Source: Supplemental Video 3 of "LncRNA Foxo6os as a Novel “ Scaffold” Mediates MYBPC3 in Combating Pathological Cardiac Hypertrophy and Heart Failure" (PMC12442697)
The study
The authors change the level of Foxo6os in mouse hearts and in cultured cardiomyocytes, and test what this does to cell growth, contraction and calcium handling under hypertrophic stress. In culture, the stress is angiotensin II (Ang II, 10 nM for 48 h).

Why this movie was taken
It is one of four calcium recordings. The paper cites Videos 1 and 2 for the effect of Ang II, and Videos 3 and 4 for Foxo6os overexpression in that setting. The individual videos are not labelled, so it is unsure whether this one shows the empty-vector control or the Foxo6os-overexpressing cells, both probably with Ang II. The cells are primary cardiomyocytes from 1-day-old C57BL/6J mice, loaded with Rhod-2 AM (orange), a dye that brightens when calcium rises; the authors use it for mitochondrial calcium. Single field, confocal microscope. The methods give recordings over 10 s intervals during spontaneous beating; no clock is printed and the frame interval is not stated. Scale bar 200 µm.

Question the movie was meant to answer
How does the calcium signal in these cells behave over time, and does it differ between cells and from the paired recording?

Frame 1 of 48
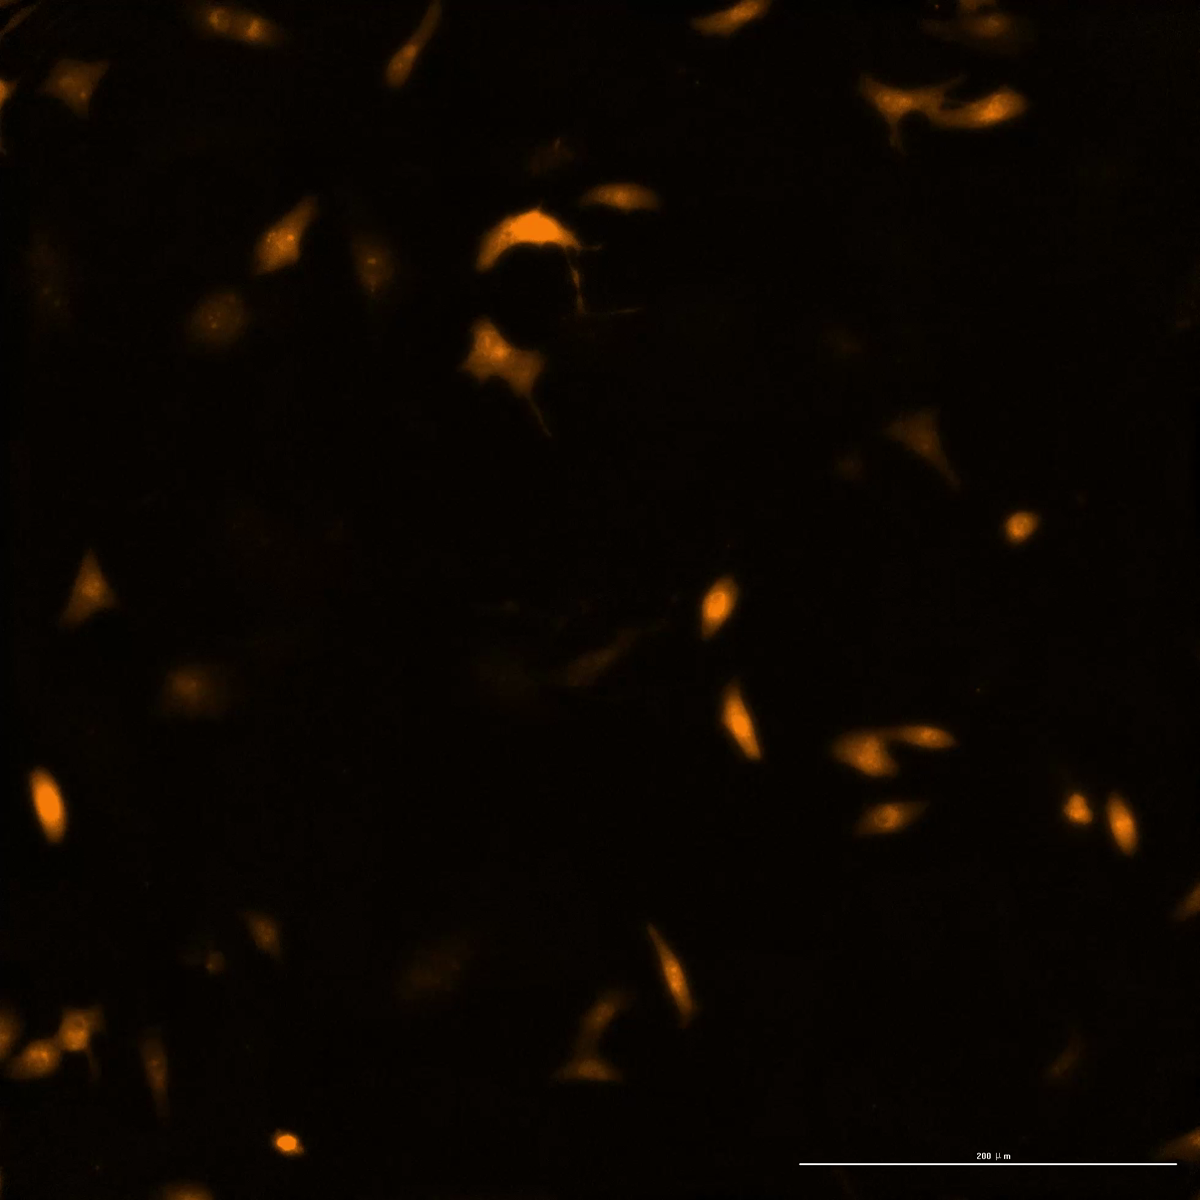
These are newborn mouse heart muscle cells, each able to run its own calcium cycle. In a beat, depolarization opens L-type channels, and the entering calcium triggers more release from the sarcoplasmic reticulum through ryanodine receptors. The myofilaments contract, then SERCA and the sodium-calcium exchanger clear the calcium. Mitochondria take up part of each load through their uniporter, which helps match ATP supply to work but is harmful in excess. Ang II, acting through Gq-coupled AT1 receptors, is known to disturb this handling as it drives hypertrophy; the experiment asks whether Foxo6os changes that response.

Here the cells are sparse, mostly spindle-shaped or triangular and roughly 30–50 µm long, with a few small and rounded. Only a few touch, so gap junctions can synchronize few of them, and most would have to beat independently. Rhod-2 signal differs widely, from barely visible cells to a very bright crescent-shaped one. This could reflect resting calcium, beat phase, dye loading or cell thickness, and one frame cannot separate them. The signal fills cell bodies, often strongest centrally around or over the nucleus, with bright spots in some cells; no mitochondrial network is resolved, so cytosolic and nuclear dye probably contribute. The small, bright, round cells may be poorly spread or stressed.

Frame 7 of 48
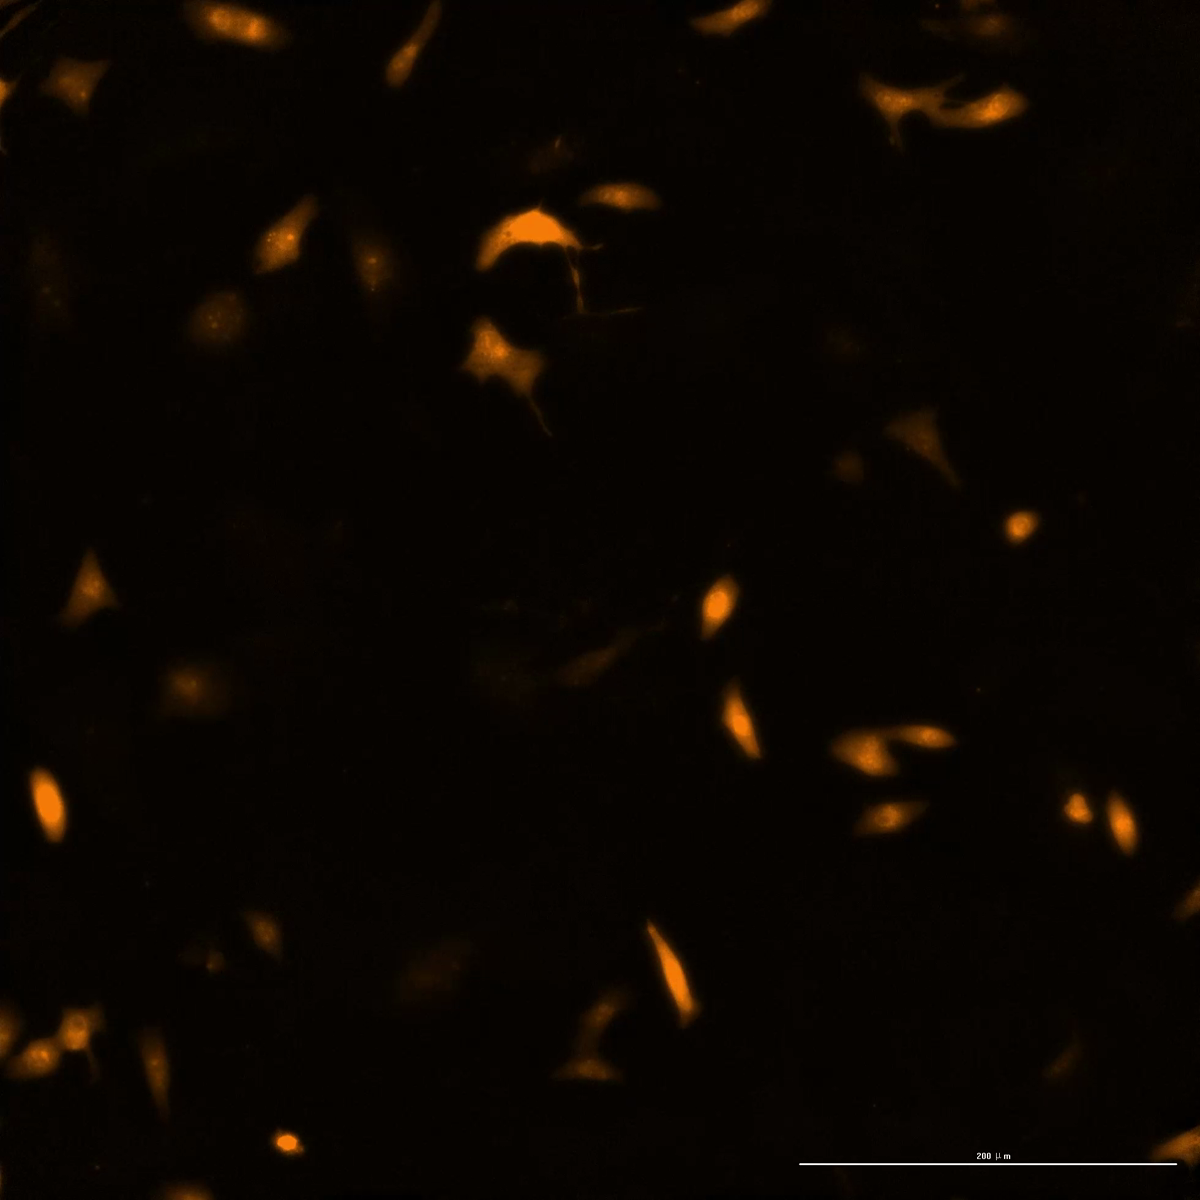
Several cells release calcium on their own schedules in these first frames, in two styles. Some give brief transients. A slender cell near the lower left doubles its Rhod-2 signal at frame 3 and falls about halfway back by frame 7; a cell cut off by the right edge rises at frame 4 and recovers in two frames; and two faint adjacent cells at the upper right edge pulse together at frames 1 and 5, as coupled beating cells would. Fast release and prompt clearance by SERCA and the sodium-calcium exchanger fit these.

Other cells step up and stay high. The slender spindle cell low in the field jumps by about three quarters at frame 6, filling to its tapered tips within one frame interval with no wavefront resolved, which fits an action potential triggering sarcoplasmic reticulum release, though a fast wave could look the same. A cell at the upper left edge doubles at frame 7, and its diffuse rise nearly hides its bright spots, so much of this signal is probably cytosolic and nuclear. A cell at the lower right edge has been raised since frame 4. The spindle cell's neighbour has not followed by frame 7. The very bright crescent-shaped and round cells barely change, so sustained calcium or heavy dye loading is likelier there than a passing beat.

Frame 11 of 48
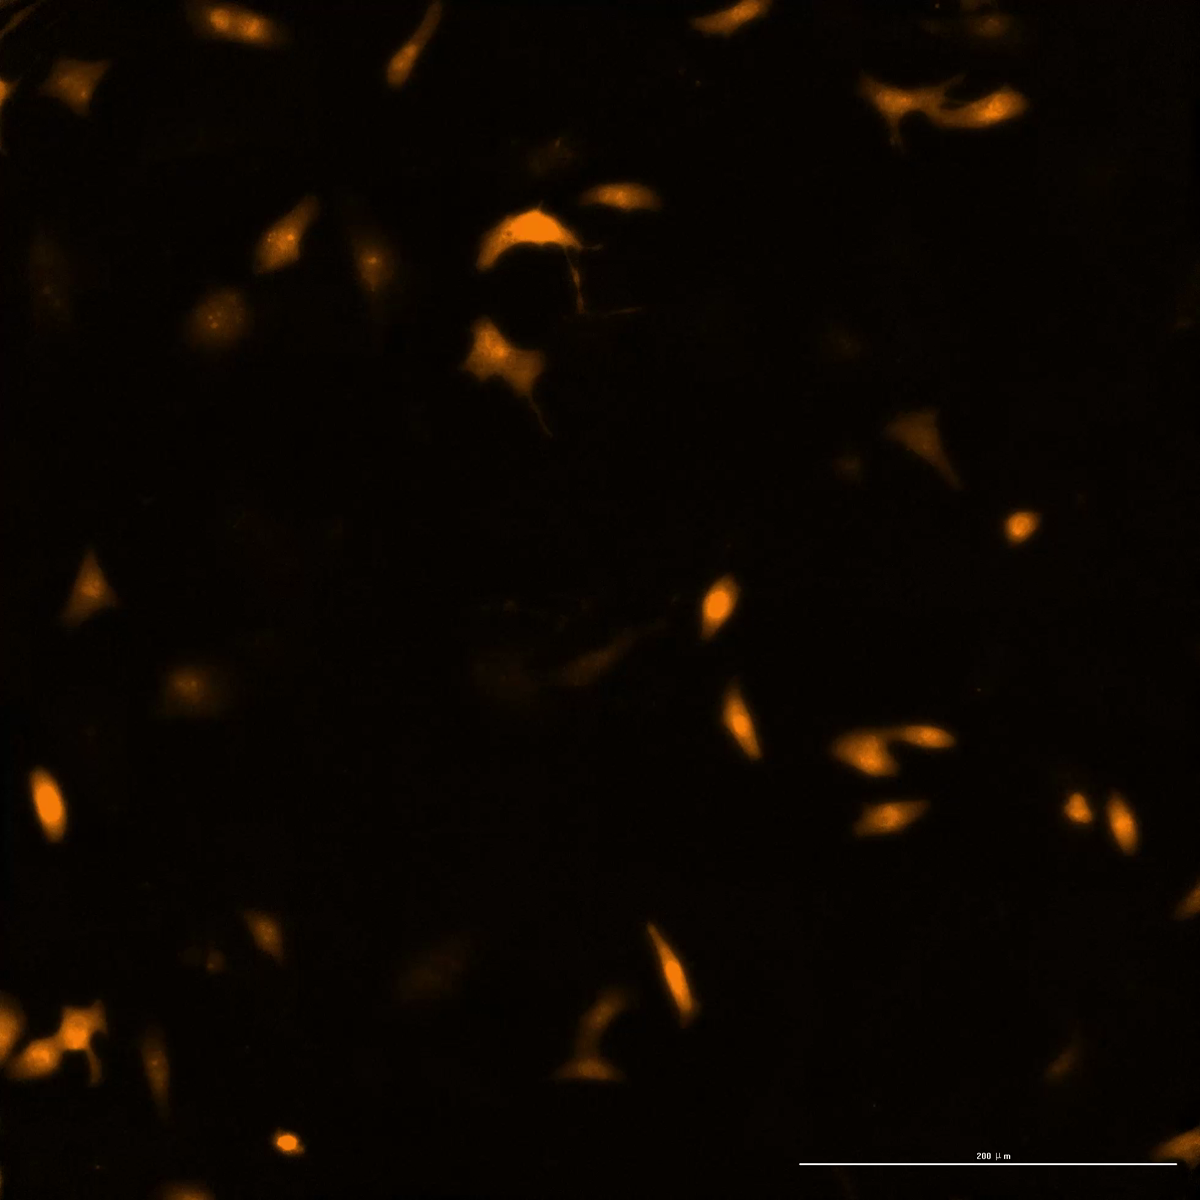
Three touching cells near the lower left edge release calcium together. Their Rhod-2 signal climbs only slowly through frame 10, then is higher in all three at frame 11, reaching the thin process of one. Gap junctions, mainly connexin 43 in heart muscle, probably pass the action potential from cell to cell, and each cell then triggers its own sarcoplasmic reticulum release. The timing is loose, however: slowly drifting cells all advance about three times their usual step between frames 10 and 11, so a few images are probably missing and no leader can be named. A lone cell right of centre, far from the three, also steps up by about a third in the same gap, so simultaneity here is not proof of coupling. The slender cell beside the three does not join, and most cells do not, which argues against an illumination change. In one of the three, the diffuse rise fills in the ring around the nucleus, again pointing to cytosolic and nuclear dye.

At frame 8 the spindle cell's neighbour rises by about half, two frames after the spindle; chance or a slow signal between them are both possible. The right-edge cell fires again at frame 8, and the upper right edge pair pulses again at frame 9, four frames after its last pulse, so a few cells do beat repeatedly. The upper left cell has dimmed and its bright spots have re-emerged, while the spindle has faded only partly; slow clearance or dye buffering could explain both.

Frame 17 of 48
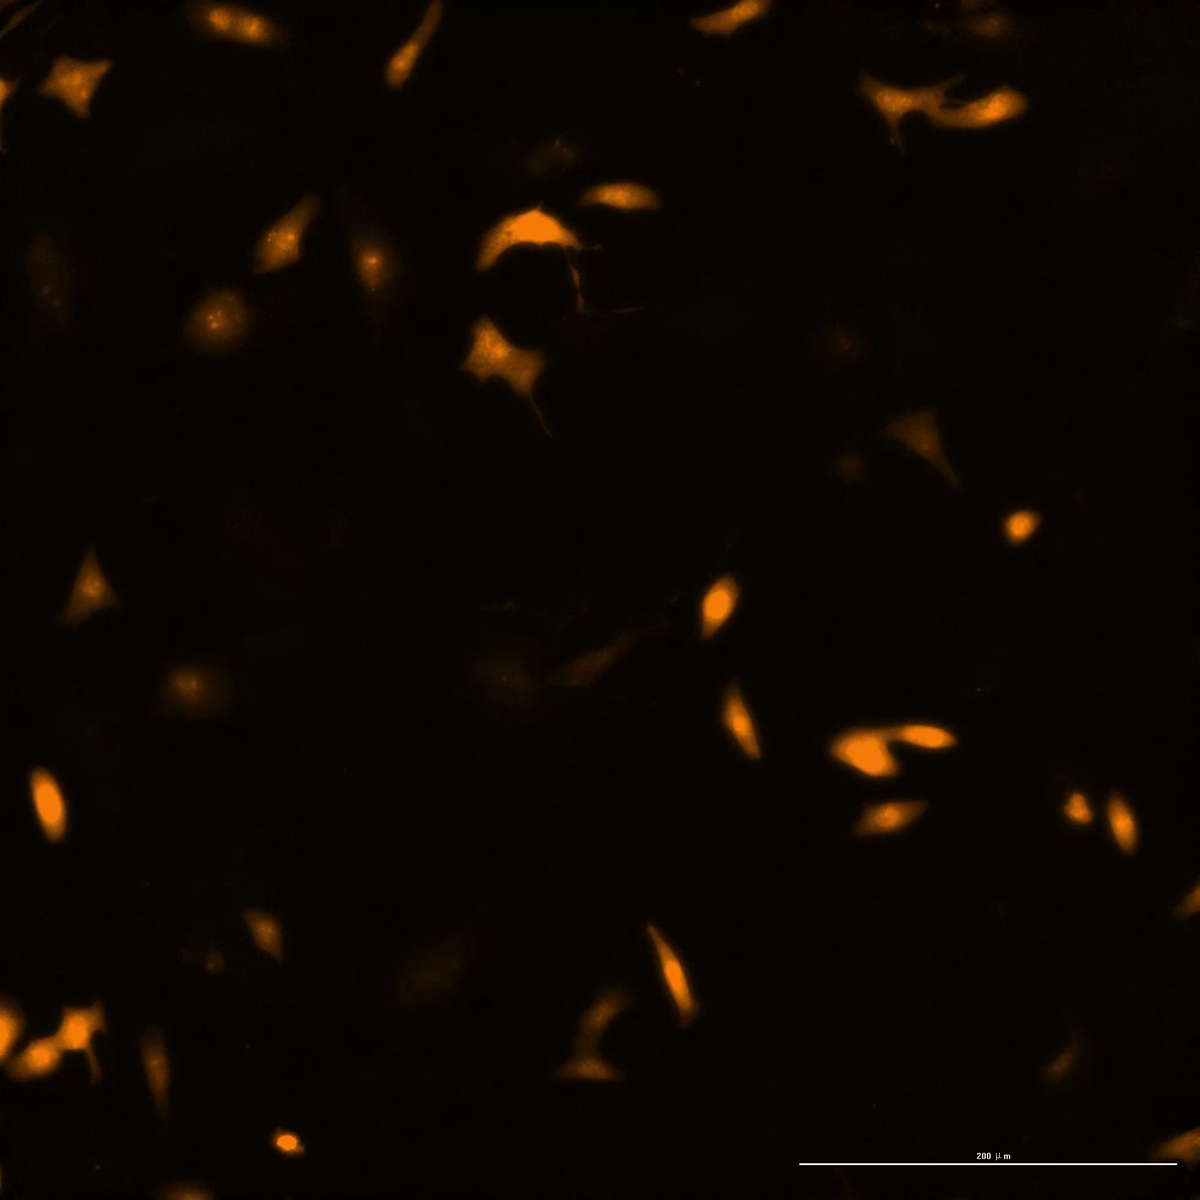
A second connected group now releases calcium: two touching cells right of centre brighten together between frames 12 and 13, peak around frames 14–16 and remain high at 17. Gap-junction coupling again seems likely, because both rise in the same interval. The separate cell just beside them stays nearly level through this stretch, but it is not a silent control: it had already stepped up by frame 11 and was still raised, so it may have been unable to respond, or its earlier rise may have helped trigger the pair through a diffusing signal. Rhod-2 fills both bodies of the pair, with no mitochondrial pattern resolved.

The group of three that rose at frame 11 climbs a little further and then holds, with bright centres that may be nuclear. Both groups thus hold a plateau for several frames. If 48 frames span about 10 s, this lasts roughly a second, longer than a typical beat transient. Slow SERCA and exchanger clearance, repeated release between samples, mitochondrial uptake or dye buffering could each prolong it.

The slender cell near the lower left releases again at frame 16, a weaker transient than its first, so it does recover and reload its stores. A star-shaped cell near the upper left steps up by more than half at frame 17. Several fainter cells climb gradually with no step, so the field still has no common rhythm.

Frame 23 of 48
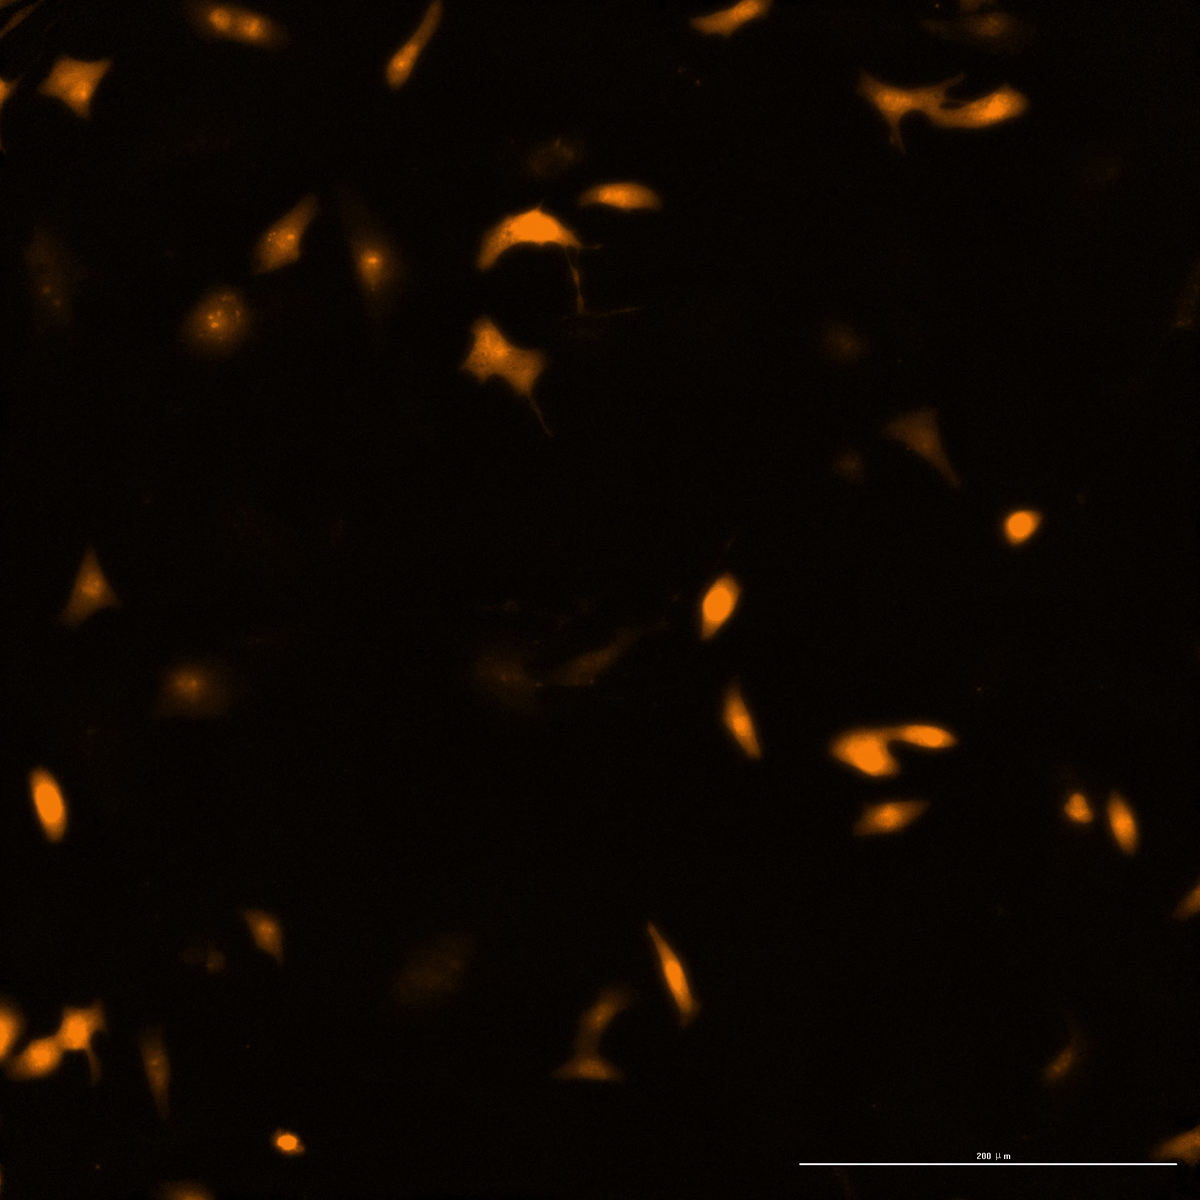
Two cells step up together at frame 23: the small round cell on the right, by about a quarter, and a compact spindle cell near the centre, by about a tenth. They lie some 165 µm apart with no visible contact, so chance, a diffusing signal or an unseen thin connection are all possible. Both had been climbing slowly for many frames, the round cell by nearly half since the start, so the step comes on top of a gradual calcium load. Slow leak or entry that brings the stores to a release threshold would look like this, though nothing here tests it. At least one of the small round cells can therefore still raise its calcium.

Elsewhere recovery is slow. The star-shaped cell peaks at frame 19 and barely declines. The coupled pair right of centre dims only slightly, and the group of three that rose at frame 11 stays well above its starting level. If 48 frames span about 10 s, that group has held raised calcium for at least 2.5 s, far longer than a typical neonatal beat transient, so a single normal beat is a less likely explanation; slow clearance, mitochondrial retention or dye buffering remain possible. The slender cell near the lower left, by contrast, falls back over about five frames, so slow recovery is not universal. The raised cells show no clear shortening, so the signal cannot be tied to contraction here.

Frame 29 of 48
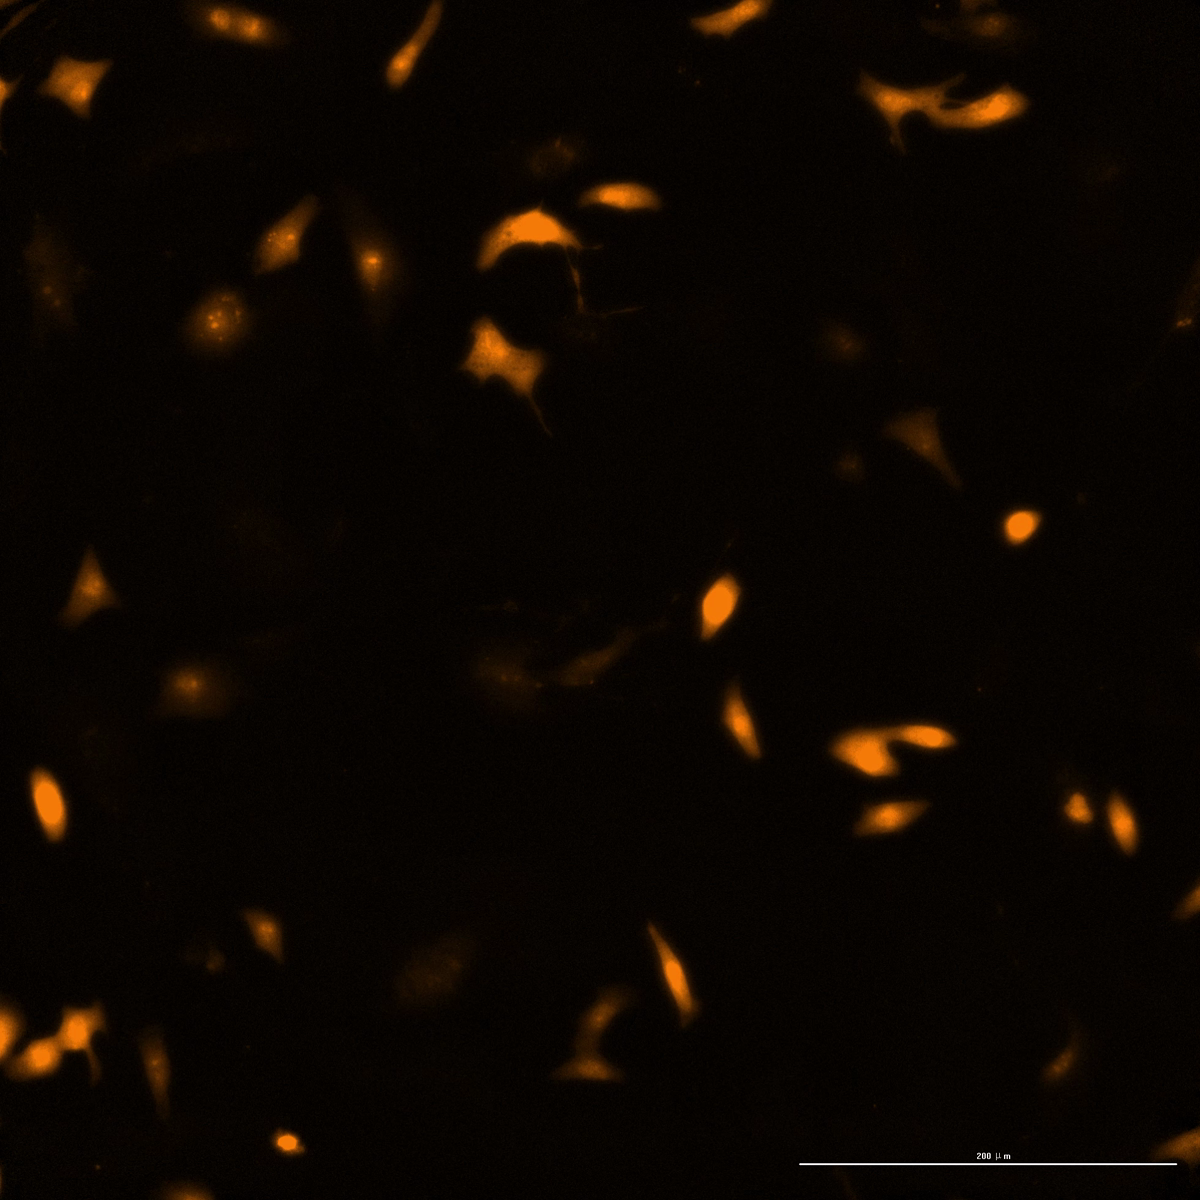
Calcium keeps shifting in individual cells, but abrupt releases are now rare. The lone cell beside the coupled pair, which had stepped up by frame 11, takes a second, smaller step at frame 28, about a tenth, and stays there. The slender cell near the lower left gives a weak third rise at frame 27. A thin cell at the right edge more than doubles its faint Rhod-2 signal between frames 23 and 29 as a smooth ramp, too gradual for one sarcoplasmic reticulum release and more like continued entry or leak that outpaces removal. Many other cells also climb slowly.

The coupled pair right of centre still loses signal gradually, most visibly in its larger cell, while the group of three stays raised and the round cell stays bright. The regular pulsing of the two cells at the upper right edge can no longer be followed above noise. Most cells are therefore quiescent or firing irregularly, although transients shorter than the frame interval could be missed. Slow clearance or mitochondrial retention would fit the lingering signal, but so would dye buffering. The brightest cells reach the top of the display range over part of their area, which could hide small oscillations.

